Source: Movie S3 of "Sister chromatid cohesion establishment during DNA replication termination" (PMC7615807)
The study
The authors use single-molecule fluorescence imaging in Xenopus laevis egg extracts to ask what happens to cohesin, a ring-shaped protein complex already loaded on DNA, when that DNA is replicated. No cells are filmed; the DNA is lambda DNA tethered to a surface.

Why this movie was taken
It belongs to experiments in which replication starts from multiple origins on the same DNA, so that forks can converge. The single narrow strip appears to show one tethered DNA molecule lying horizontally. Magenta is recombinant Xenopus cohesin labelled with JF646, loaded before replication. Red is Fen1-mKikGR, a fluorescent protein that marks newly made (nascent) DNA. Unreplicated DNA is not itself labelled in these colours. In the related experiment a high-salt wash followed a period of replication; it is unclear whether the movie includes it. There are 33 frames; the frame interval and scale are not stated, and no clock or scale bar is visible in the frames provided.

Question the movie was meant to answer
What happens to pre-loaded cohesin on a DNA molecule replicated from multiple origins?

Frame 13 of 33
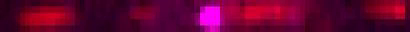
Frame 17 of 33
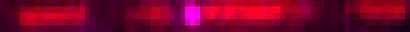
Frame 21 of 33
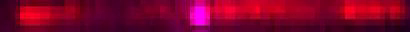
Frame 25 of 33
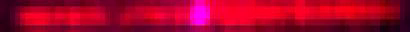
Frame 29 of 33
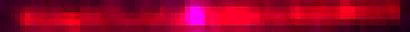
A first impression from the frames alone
The cluster moves back over DNA that already carried Fen1. Seen: at frame 17 Fen1 reaches the cluster's right edge. By frames 20-23 the cluster has shifted right by about 2% of the strip and covers a stretch that was Fen1-positive at frame 17. The outer tracts do not shift with it. Established: a fork does not normally un-replicate DNA. Inference: if the coordinates hold, some rings now lie on replicated DNA, as expected for transfer to the sisters, perhaps driven by the fork arriving from the left. The notes describe the reversal but do not draw this consequence. Local DNA stretching or blur could mimic it, since the shift is only about two native pixels.

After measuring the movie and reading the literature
Cohesin wobbles about one pixel where forks meet
In one filmed DNA molecule the cohesin cluster shifts back by about one camera pixel (0.4-0.8 kb) as the second replication fork arrives, then drifts back again; the shift is too small to separate from ordinary wandering, and it fits the authors' conclusion that cohesin stays on copied DNA where forks meet.

The decisive tests first. The claim needs a shift larger than ordinary wandering, a fixed DNA marker next to the cluster, a Fen1 edge that does not retreat, and repeats in other molecules. The first was run and came out against it. The second could not be completed. The third holds in only two readable rows. The fourth cannot be run on the supplied movies, as none of the four opened shows nascent DNA and termination together.

What is seen, in 1 of 1 molecule: the cluster, pushed left until frames 17-19, lies about one native pixel further right in frames 20-25 and is back by frames 32-33. The estimate runs from 0.58 to 1.26 pixels with the windows chosen, about 0.4-0.8 kb. Allowing for that choice, a random walk with the cluster's own step size gives a jump this large in 62% of traces, and a correlated stationary wobble in 8.7%. Still spots with measured control jitter almost never do, and none of 5 control spots in three other movies reached it. So localisation noise alone is unlikely, but undirected wandering is enough.

Two findings favour the first reader. Three more distant Fen1 tracts do not move with the cluster. In Fig. 2A, where the channels are separate, the Fen1 edge holds its place in rows 19, 21 and 22, although row 22 is a dim cohesin frame. The tract touching the cluster gave inconsistent shifts, so a purely local movement of DNA stays open. The reversal also begins in the frame when Fen1 fills the left flank. That fits termination, but replisomes are unlabelled, so pushing by the left fork is untested, as is entrapment of both sisters.

By eye, Fig. 2B shows a back-step of about 0.8-0.9 kb over its last frames, while S7B and S7E show none that is clear. Small steps after convergence are therefore not unique to this molecule, but they are not general.

The consequence drawn, cohesin lying on replicated DNA, is the source paper's main conclusion and is supported there by salt resistance and sister-tethering experiments. It does not need a backward step, since all DNA at the site is copied once forks meet. The paper reports larger movements and links them to sister collapse; this one falls below its thresholds. The nearest other paper opened, with purified yeast proteins, sees cohesin pass one of two stalled converging helicases in 16% of cases. What remains new is an undescribed one-pixel kink, probably ordinary. Unsaturated raw channels, labelled replisomes and the authors' 64 scored Fen1 events would settle it.

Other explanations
1. Active displacement by the arriving left fork, or transfer behind the right fork (about 8%). For: timing, Fen1 edge not retreating. Against: one molecule, temporary, not above a random walk.
2. Local DNA movement or tension change, including a sister end leaving the surface (about 15%). For: the paper attributes larger post-termination movement to sister collapse, and fig. S13 shows cohesin moving with collapsed sisters; the right Fen1 end retreats from x about 403 to 393; the adjacent tract could not be tested. Against: that retreat is leftward, opposite to the shift; three other tracts are fixed.
3. Stage drift or channel misregistration, or loss of nascent DNA (about 2% together). Against: stationary tracts, stacks aligned by the authors, Fen1 edge stable in the readable rows.

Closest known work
PMC7615807 (opened, source): same molecule and same consequence, cohesin on replicated DNA after termination. Left over: only a sub-threshold one-pixel back-step, plotted but not described.
PMC7619401 (opened in passages): purified yeast CMG and cohesin; cohesin is confined between converging CMGs and passes one of two stalled CMGs in 16% of cases. Same: cohesin behind a helicase at convergence. Differs: no extract, no nascent DNA label in the passages read, freely diffusing single rings.
PMC7619402 (opened in passages): bulk reconstitution; preloaded cohesin stays through replication and holds both or often only one product. Bears on topology, not on position.
PMC5167347 (not opened, abstract only): human cohesin diffuses on DNA, consistent with topological entrapment.

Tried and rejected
Unmixing Fen1 under the cluster by R-B: both channels saturate. Adjacent right tract as fiducial: four windows, profile and gradient, -3.0 to +3.0 px; a control shift of the early profile was recovered, but controls on the later profile mostly failed. Display-pixel texture shifts: biased to zero by the upsampled grid, redone on native pixels. Early static spots in this movie as controls: too dim, step SD 3.0-3.6 display px. Permutation p=0.012: dropped in favour of nulls corrected for window choice. My first reading, relaxation at termination as a cause separate from jitter, could not be separated from wandering.

